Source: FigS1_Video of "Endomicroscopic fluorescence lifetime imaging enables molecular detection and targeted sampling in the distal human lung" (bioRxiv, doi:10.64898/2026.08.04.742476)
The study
The authors pass a 1.9 mm imaging and sampling catheter through a bronchoscope into ventilated ex vivo human lungs unsuitable for transplantation. They test imaging of lung tissue, with and without fluorescent SmartProbes for bacteria or activated neutrophils, and fluid sampling from the imaged region.

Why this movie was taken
Probably to document baseline lung anatomy from endogenous autofluorescence, without probe. The file label includes "RLL" (presumably right lower lobe) and "BLB" (unexplained, possibly baseline). Left: green-channel intensity (black-green-yellow-white), with display limits that differ between frames. Right: green-channel lifetime, 0 to 3.5 (ns in the paper), blue short, red long. The paper's green band is 498–565 nm, excited at 490 nm. The scalloped outline is the edge of the displayed image. Stated rate about 3 frames/s; only frame numbers are printed. Scale bar 100 µm.

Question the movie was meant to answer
What do intensity and lifetime show of the tissue at the fibre tip, and do they vary over the recording?

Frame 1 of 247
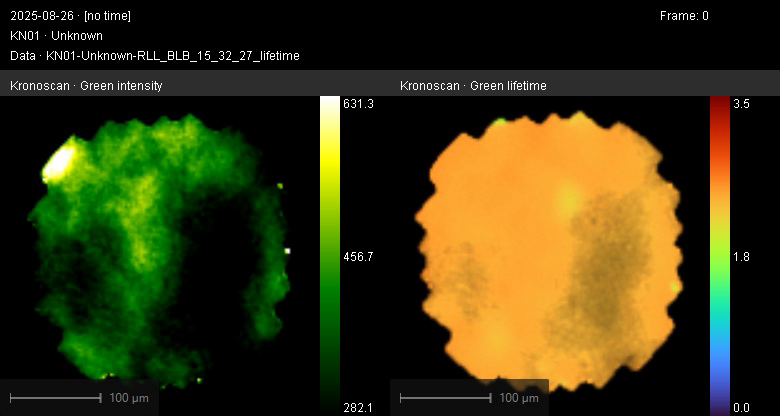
The fibre tip is resting against the gas-exchange region of a ventilated donor lung, probably without added probe, so the signal should be the tissue's own fluorescence. Here, air-filled alveoli are separated by thin septa carrying epithelium, capillaries and a scaffold of elastin and collagen, which stretches and recoils with each breath. In other lung studies excited near this wavelength, elastin in the septa supplies most of the visible structure (PMC7202624, PMC9951616), with smaller contributions from cellular flavins and, in macrophages, lipofuscin-like pigment.

At this moment the tissue forms a broad, diffuse band that borders a dark space roughly 100 by 200 µm, the size expected of an alveolar airspace. A weaker dim area on the other side of the band may be a second airspace. The soft margins suggest a wall seen obliquely or slightly compressed.

Lifetime is nearly uniform at about 2.4 ns, suggesting one dominant fluorophore mixture, presumably elastin-rich matrix. The saturated body at the edge, about 45 µm long, shares that lifetime, which favours dense elastic fibre over a different fluorophore, though a macrophage cluster remains possible. A small patch beside the airspace is about 0.2 ns shorter-lived, perhaps a cell or material on the tip. The dark space is dim rather than empty, so its lifetime may come from out-of-focus tissue or background.

The recording tests whether these patterns persist.

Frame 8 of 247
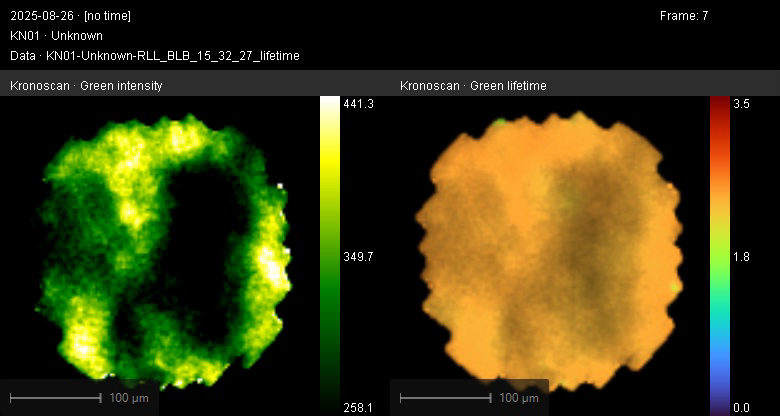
The alveolar tissue holds almost still against the fibre for over a second, then moves abruptly within about one second. The saturated body leaves the field, while septal tissue strengthens along the far side of the airspace, so a single airspace about 90 by 200 µm now appears nearly encircled by its walls. A ventilator breath sliding or stretching the septa could do this this fast, but so could catheter slip; one movement cannot separate them. The field as a whole has dimmed, airspace included, from a median near 345 to 300 on the intensity scale, as if less tissue were pressed to the tip. The walls only look brighter because the display ceiling has fallen from about 600 to 441.

Lifetime in the walls stays near 2.4 ns, consistent with a similar elastin-rich mixture. The short-lived patch stays where it was but has lost nearly half its contrast, fading evenly frame by frame even while the tissue was still. Such a steady fade is unlike the abrupt tissue movement and suggests that the lifetime panel may be averaged over several frames, so a fixed position there says little yet about whether the patch belongs to tissue or to the tip.

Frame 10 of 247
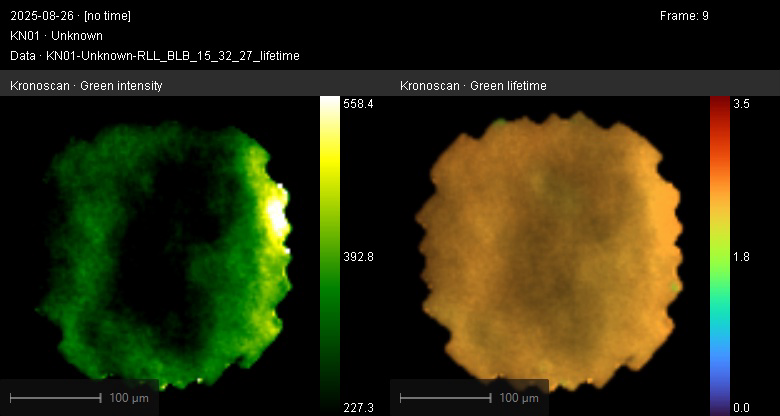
The alveolar tissue continues past the fibre tip, now mainly sideways. Over about 0.7 s the central septum and the opposite wall both move roughly 40 µm the same way, while the airspace between them stays about 100 µm wide. Matching wall movement with little widening points to bulk sliding rather than in-plane inflation of this alveolus, though either breathing or catheter slip could drive it.

The trailing wall enters as a broad band with a low shoulder projecting into the airspace, perhaps a septal fold or edge, and a very bright body about 40 µm long appears at the field margin. Its length matches the earlier saturated body, but its identity is untested. It raises the display ceiling to 558, which exaggerates the fading elsewhere; even so, the central septum truly dims, from about 400 to 310, and the airspace dims too, as if the tissue were lifting slightly off the tip.

The bright wall stays near 2.4 ns, so its intensity probably reflects denser or closer matrix, not a new fluorophore. The short-lived patch keeps fading evenly in place as tissue passes, again as a panel averaged over several frames would show.

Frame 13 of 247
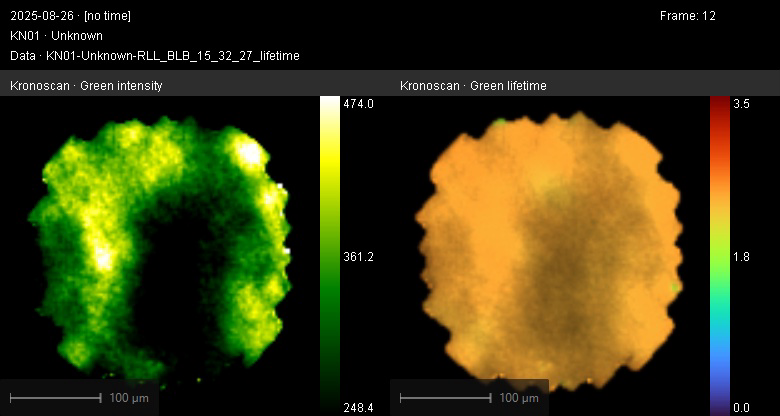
The alveolar septa probably settle more closely against the fibre tip over about one second, reversing the dimming noted earlier. The central septum really does brighten, from roughly 310 to above 400 on the intensity scale, a rise too large to come from the changed display limits. Its lifetime stays near 2.4 ns, so closer contact, or denser elastin-rich matrix coming into focus, explains this better than a new fluorophore.

The tissue also slides in a new direction, along the long axis of the airspace. The arching end wall and a bright spot in the septum shift some 30–45 µm together, while the airspace stays about 100 µm wide and its opposite end fades or leaves the field. Sliding plus changing contact could come from ventilation or from catheter movement; a repeating cycle would favour breathing.

The short-lived patch has nearly faded from its first site while a similar one grows about 20 µm away, offset the way the tissue first slid. Gradual fading of one and growth of the other is what several-frame averaging would make of one abrupt step.

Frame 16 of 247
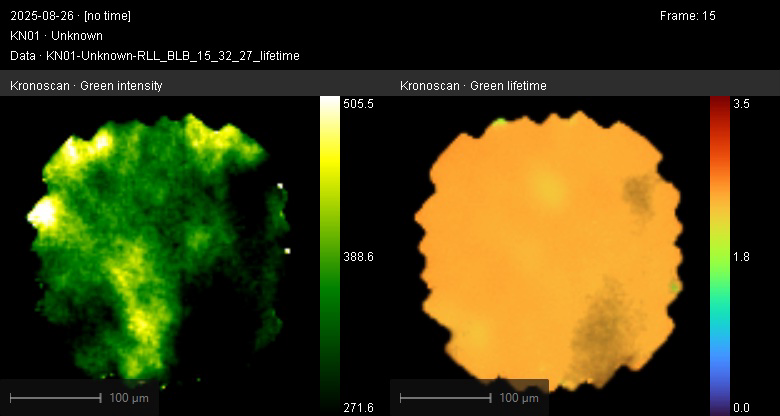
The alveolar tissue keeps sliding past the fibre tip, carrying the airspace partly out of view. Over about one second the bright spot in the central septum travels roughly 90 µm, in similar steps of 25–35 µm per frame, along the airspace and toward the opposite wall, which largely leaves the field. This continues the previous movement without reversing, so it fits one limb of a breath or a steady catheter drift.

Behind the end wall comes a broad, mottled sheet of tissue, probably septa seen face-on or pressed flat against the tip. A second dark space appears beside the sheet, separated from the first by only faint tissue, perhaps a thin septum or the rim of an alveolar opening.

Lifetime stays near 2.4 ns, consistent with a similar matrix-rich fluorophore mixture. The first short-lived patch has now vanished at an even rate over 15 frames, while its replacement 20 µm away has grown. The tissue crossed the field several times faster, so the lifetime panel appears to average about 15 frames, or 5 s. Part of its uniformity is therefore averaging, and a fixed position over a few seconds cannot separate tip from tissue.

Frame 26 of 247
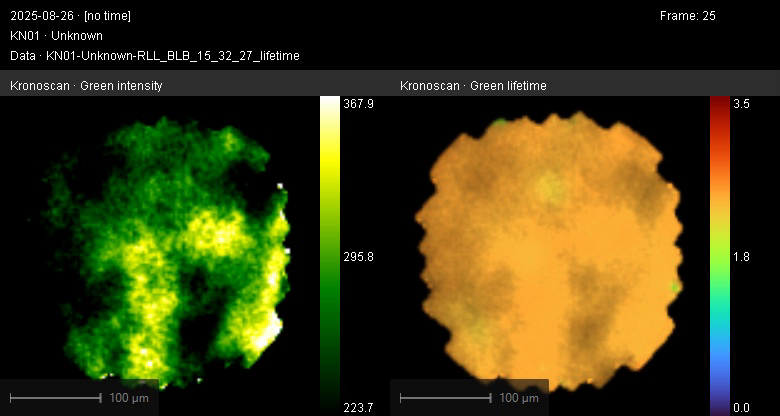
The alveolar tissue reverses its slide and partly retraces its path, a clear back-and-forth and the best support yet for ventilation, although one excursion does not exclude a catheter rebound. The septa move on another 60–80 µm, nearly stall for over a second, then return some 60–70 µm in about one second, the fastest single step being 35–40 µm. The original airspace and its far wall come back into view.

At the turning point the dark space noted earlier becomes a second airspace, roughly 95 by 130 µm. The faint tissue between the two resolves into a band about 30 µm wide, favouring a shared septum.

On return the whole field dims: septa fall from about 470 to 320, and airspaces from about 300 to 220. Light from the dark spaces dropping along with the walls points to tissue pressing less firmly on the tip, with less out-of-focus septum behind it. The first airspace appears narrower, perhaps from deflation or a different optical section, though lower display limits also reveal dim tissue.

Lifetime stays near 2.4 ns as intensity falls, again favouring changed contact over changed fluorophore, within the limits of its averaging.

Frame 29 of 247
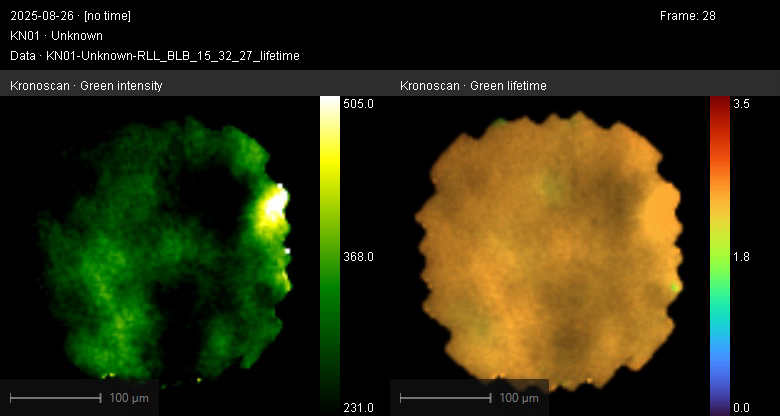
The alveolar tissue now slides sideways, across the airspace's long axis, so the retracing seen earlier gives way to a new direction. Septal features shift about 30–50 µm in a second, mostly in the first step and then more slowly, as a breath or catheter slip nearing its limit might. The second airspace comes further into view, about 80–95 µm across, and a very bright body roughly 60 µm long enters on its far wall. It may be the body seen at frame 10 returning after about 6 s. The whole field is also dimmest at frame 27, as it was at frame 10, 17 frames or about 5.7 s earlier. Both recurrences suit slow ventilation, but the body's identity is unproven.

The central septum only looks faded at the end: as the display ceiling climbs from 368 to 505, its estimated intensity dips, then recovers or rises, while the wall opposite dims relative to it. Contact probably shifts between septa, as if the tip tilts.

The bright body reads near 2.4 ns, again favouring dense elastin-rich matrix over a distinct fluorophore, though similar lifetime, and averaging over time, cannot exclude macrophages.

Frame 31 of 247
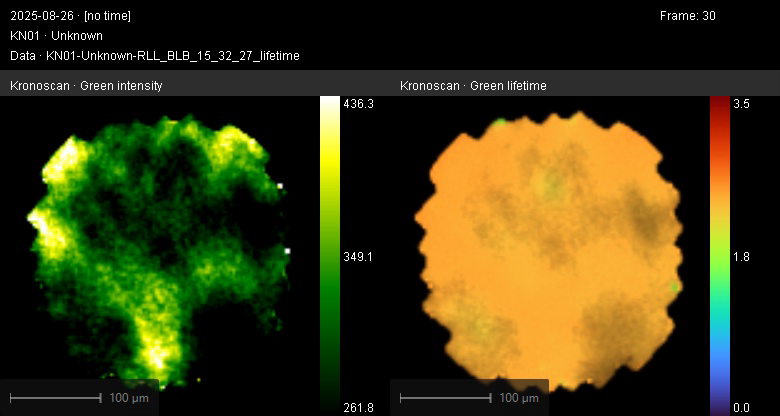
The alveolar tissue reverses its sideways slide within about 0.7 s, pulling the bright body back out where it entered. The junction between septa shifts roughly 20 µm, then 30 µm, so the return accelerates. This second back-and-forth fits breathing, although catheter rebound remains possible.

The tissue does not move as one rigid sheet. The second airspace widens from about 50 to 85 µm in the first step because its far wall travels farther than the central septum. The alveolus may be opening, or the tip may be sampling a different depth. The central septum brightens modestly to above 400 and narrows to about 50 µm, dividing this airspace from a newly exposed dark space, probably another alveolus. A firmer, more edge-on view could explain this, though the raised display floor exaggerates the narrowing.

Lifetime stays near 2.4 ns, consistent with matrix. The small short-lived patch, and a fainter second one, have held their places since about frame 16 while the septa swung to and fro. That is about as long as the averaging time, so they now look more like material stuck to the tip than cells in a septum.

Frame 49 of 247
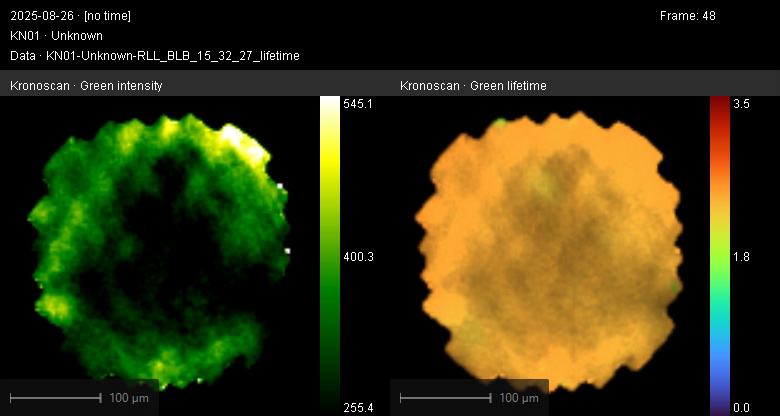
The alveolar tissue completes another out-and-back swing and starts a further one, so a repeating cycle is now clear. Septa travel outward to about frame 37, come back by frame 44, then set out again. Matching moments have recurred: the field is dimmest, with tissue at or near its return limit, at about frames 10, 27 and 44, and almost the same view of the septa, offset by only about 25 µm, returns 16 frames after frame 20. A cycle of 17 frames is about 5.7 s, or 10–11 per minute. In other donor lungs ventilated for this kind of imaging the ventilator ran at 12 per minute (PMC9951616), so breathing is the natural driver, with slow catheter drift adding the offset.

At full excursion the bright spot where septa meet draws out into a straight strand at least 70 µm long. This favours an elastic-fibre bundle or edge-on septum over macrophages for this spot.

The central septum has now almost left, and one airspace about 150 by 200 µm fills the field. It may be inflating, but an altered optical section could also enlarge it, and the higher display ceiling (441 to 545) dims its walls. Lifetime stays near 2.4 ns, and the short-lived patches stay fixed through several swings, favouring material on the tip.

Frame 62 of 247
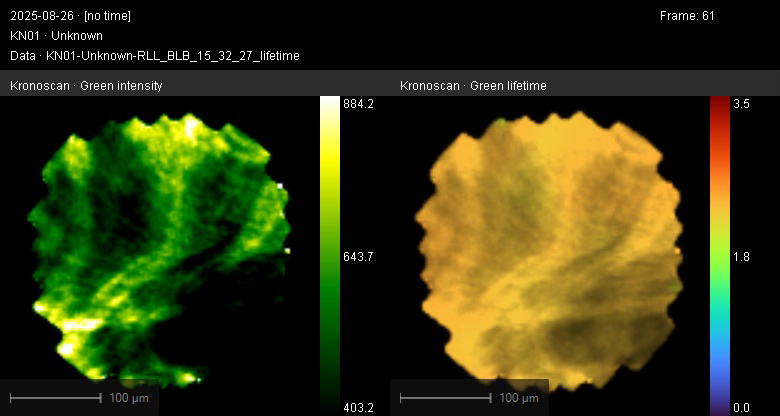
The fibre tip now meets different, more strongly fluorescent tissue. The open airspace persists for about a second while its lower wall fades. A bright septal region then enters from the side and slides roughly 40 µm in a second. Over the next 1.3 s or so, the scene changes abruptly to streaked, then sharply resolved tissue. This comes about 17 frames after the last return limit, when the next breath was due, but it is far larger than earlier swings and nothing returns to its start. Catheter advance or firmer pressing probably adds to breathing.

The new tissue forms a curving band about 250 µm long and 20–25 µm wide, which splays into finer parallel strands. Dark spaces on either side may be compressed alveoli. The pattern suggests elastic fibre bundles in gathered septa or an alveolar-duct wall. The brightening is real: the display floor now matches the previous midpoint, near 400, and strands exceed 640. Closer contact or denser matrix could explain it.

Lifetime falls from 2.38 to about 2.26 ns, the first broad shift seen. It slides evenly from frame 58, before the brightest tissue arrives, and equally in strands and dark spaces, so averaging blurs its timing. Different tissue, background or an instrumental change remain possible.

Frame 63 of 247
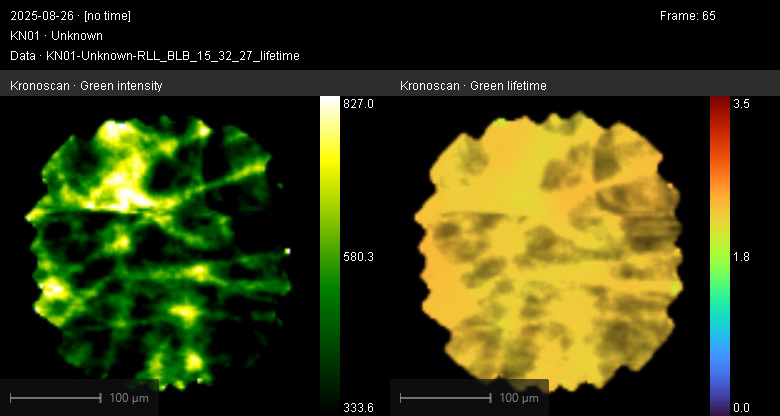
The fibre tip now meets a fine meshwork in place of the broad curved band, probably because the catheter shifted or pressed differently. The printed counter jumps from 61 to 65, so about 1.3 s passed and intermediate motion is hidden. No septum can be followed across the gap.

Strands roughly 10–20 µm wide, one over 100 µm long, join at bright nodes and enclose gaps of 20–50 µm. These gaps are small for inflated human alveoli, so they may be partly collapsed alveoli or openings in gathered elastic tissue. The compact nodes, some about 25 µm across, could be fibre junctions or macrophages. A straight horizontal edge suggests tissue moved during scanning, so strands parallel to it need caution.

The gaps genuinely darken, falling below the lowered display floor, as if less out-of-focus tissue lies behind them. Lifetime falls again, to about 2.2 ns, in strands and gaps alike, which gives no evidence of separate fluorophores. The two short-lived patches that had stayed fixed through the earlier swings no longer stand out. Material on the tip may have been wiped away as the tissue changed, or the tissue's lifetime may simply have fallen close to theirs.

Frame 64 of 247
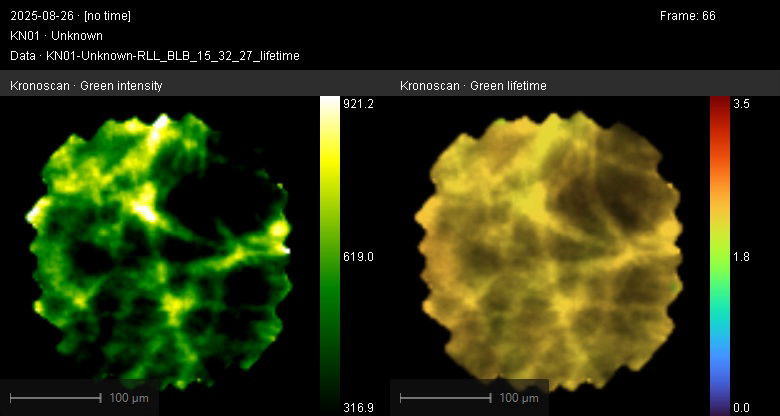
The septal meshwork opens up within about a third of a second, probably because the tissue slides or lifts against the tip, or stretches as the lung inflates. A dark space about 120 by 70 µm replaces a strand and several smaller gaps. The display floor barely changes (334 to 317), so signal there really is low, as expected of an airspace. Its size suits an alveolus or duct opening better than the small gaps around it.

Fine strands roughly 10 µm wide fan faintly across this space and converge on a bright branch beside it. They are probably elastic fibres in a thin or deeper septum. Other strands radiate from a node below, favouring fibre junctions there over macrophages. The earlier straight edge has vanished, confirming scan motion.

Lifetime is about 2.2 ns and still drifting down slightly. Because the panel averages several seconds, it cannot yet separate the nodes from the spaces that have just replaced their neighbours. The darker lifetime panel mostly tracks intensity.

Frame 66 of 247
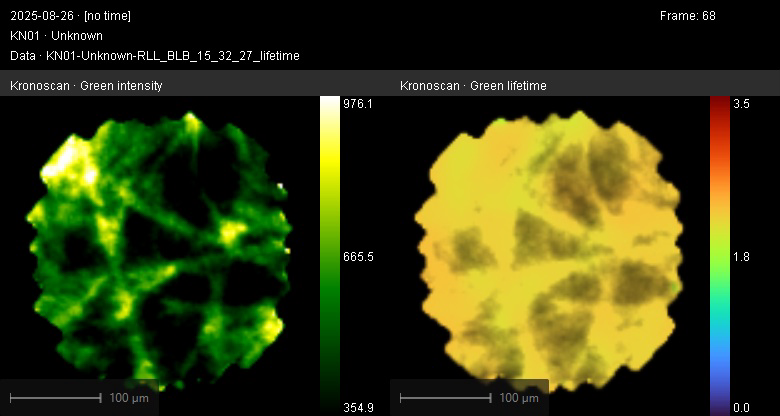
The alveolar meshwork continues to open and resolves into tissue partitions around separate spaces, probably as it stretches during inflation or shifts against the tip. Over about 0.7 s, the narrow wedge between two converging strands widens from roughly 35 to 55 µm. Strands farther along slide about 50 µm, then 25 µm, toward the brighter tissue, but the gaps change shape as they go, so this is not purely rigid sliding. A rising display floor (317 to 355) exaggerates the gaps only modestly.

The large dark space gains a visible far wall, making it an airspace about 80–90 µm across. A fine strand crosses it, probably an elastic fibre or thin septum at another depth. Below, a strand separates two more gaps. These larger spaces favour small or partly inflated alveoli over the collapsed ones considered earlier.

Lifetime keeps sliding evenly, to about 2.16 ns, although the tissue changes unevenly, as averaging across an earlier abrupt change would produce. The former short-lived patches leave no trace in the new pattern.

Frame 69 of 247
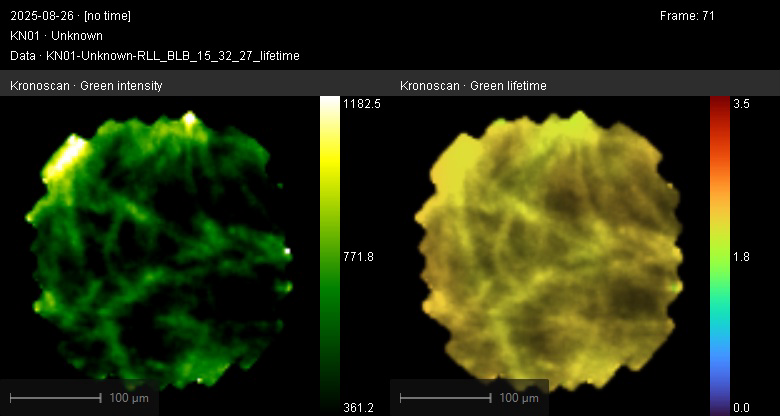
The septal network loosens into finer strands and then nearly stops moving, probably as an inflation limb ends or the tip settles on a different depth. Most of the change comes in the first third of a second, and the tissue barely shifts in the last. The two converging strands keep their places within about 10 µm, while the bright tissue at the lower margin slides some 30 µm outward and fades, so this is not one rigid slide.

Two bright nodes truly dim, since the rising ceiling (976 to 1183) cannot account for all of their loss. One gives way to a thin curved strand, and several strands about 10 µm wide fan across the upper airspace. This favours elastic fibres spread through thin septa over macrophages. Meanwhile the corner and upper margin brighten, suggesting that contact shifts there.

Lifetime stops falling at frame 68 and settles near 2.1 ns. Its whole fall spans about 14 counter steps, roughly the averaging time, and is centred on the counter gap, so the underlying change was probably abrupt. Dark spaces shortened almost as much as strands (2.36 to 2.15 against 2.38 to 2.09 ns). New tissue filling the depth of view could do this, but so could an altered background or instrument setting.

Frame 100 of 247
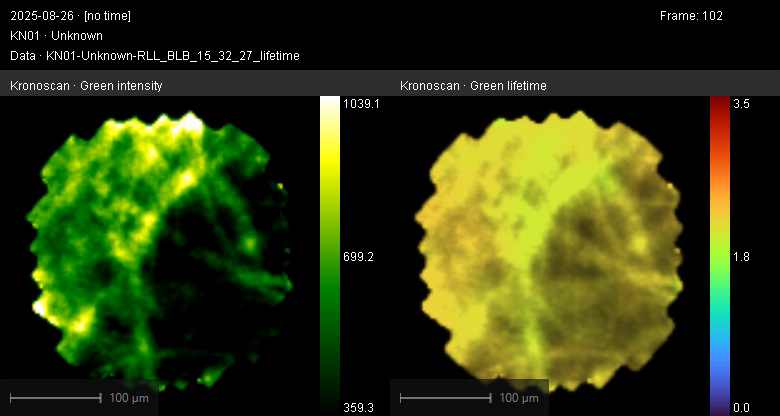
The alveolar tissue reorganises over about 3 s and then almost settles, probably as septa fold or flatten against the fibre tip beside an open airspace. The quickest change, at frames 73–76, comes when a breath is due on the earlier 17-frame cycle. The strand meshwork gives way to a mottled sheet with a curved rim, bordering an airspace roughly 150 by 200 µm. The sheet truly brightens, because the display floor barely changes, suggesting closer contact. Fine strands still cross the space but fade, consistent with elastic fibres in a deeper or receding septum. The rim could be an alveolar mouth, where elastic fibres are known to concentrate.

For the last 7 s the rim drifts only about 20 µm. Only a faint flicker of motion at about frame 92 marks the next expected breath, so the tip is probably wedged firmly enough to move with the lung.

The rim and its stem read about 2.0 ns, against 2.1–2.2 ns in the neighbouring sheet. This is the clearest lifetime contrast to follow anatomy so far, and slow drift makes averaging matter less. The dim stem is short-lived while a bright marginal patch is not, so count rate alone is unlikely. Different matrix composition is possible, but tip-fixed effects remain.

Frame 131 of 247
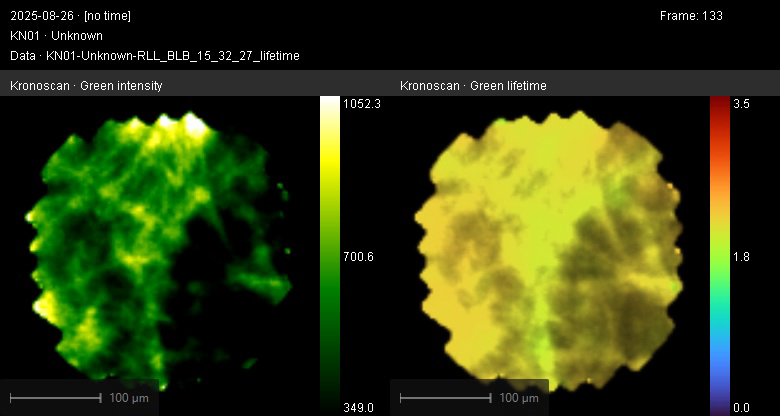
The alveolar tissue now creeps: over about 10 s the rim and its stem drift together some 15–20 µm toward the airspace, while a strand on its far side moves only about half as far. The airspace therefore narrows from one side, as if septa were slowly spreading against the tip. Relaxation under steady pressure, slow deflation or catheter creep could each explain this.

Breathing has not stopped. Beginning at about frames 105 and 122, 17 frames apart, the bright tissue along one margin dims by roughly 7–9% over a second or two, the rim steps back by about 1–2 µm, and most of the lost brightness then returns. A wedged tip moving with the lung would leave just such a small residue of each breath.

The rim loses its smooth edge and truly dims, from about 940 to 845, since the display limits barely change. Behind it, tissue forms a ring about 45 µm across that later opens on one side, and a dim gap widens in the sheet. Unfolding septa, or a changing depth, could produce this.

The shortest lifetimes, near 2.0 ns, still trace the stem and rim and shift with them by a similar distance. This modestly supports a matrix difference along this strand, although a tip effect is not excluded over so short a path.

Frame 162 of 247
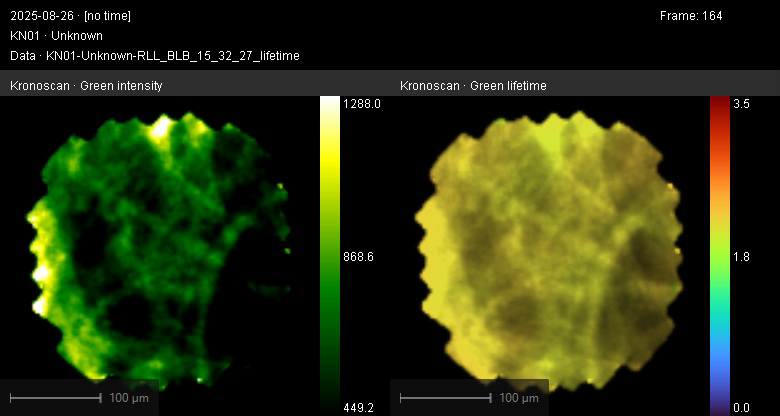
The alveolar sheet spreads further across the fibre tip, now in spurts timed to breathing. After about 3 s of near stillness, its rim and stem advance roughly 40–50 µm into the airspace, mostly after frame 142 and again from frame 159, close to one 17-frame cycle apart. At the first spurt the marginal tissue dims by almost a tenth and the rim steps back about 2 µm before moving forward farther than it retreated. Each breath therefore seems to ratchet the tissue along rather than swing it, which suggests septa slipping or yielding under the wedged tip as the lung moves.

The rim resolves into a smooth strand about 10 µm wide, probably an elastic fibre along a septal edge or alveolar mouth. Behind it, the sheet opens into a lacy mesh with a gap about 50–60 µm across, suggesting septa being stretched or sampled at another depth; the raised display floor exaggerates the gap. Tissue along the opposite margin truly brightens, nearly doubling, probably through denser matrix or firmer contact.

The shortest lifetimes, near 2.0 ns, keep following the stem as it advances, strengthening a tissue contribution, while the bright margin remains slightly longer-lived at about 2.1 ns.

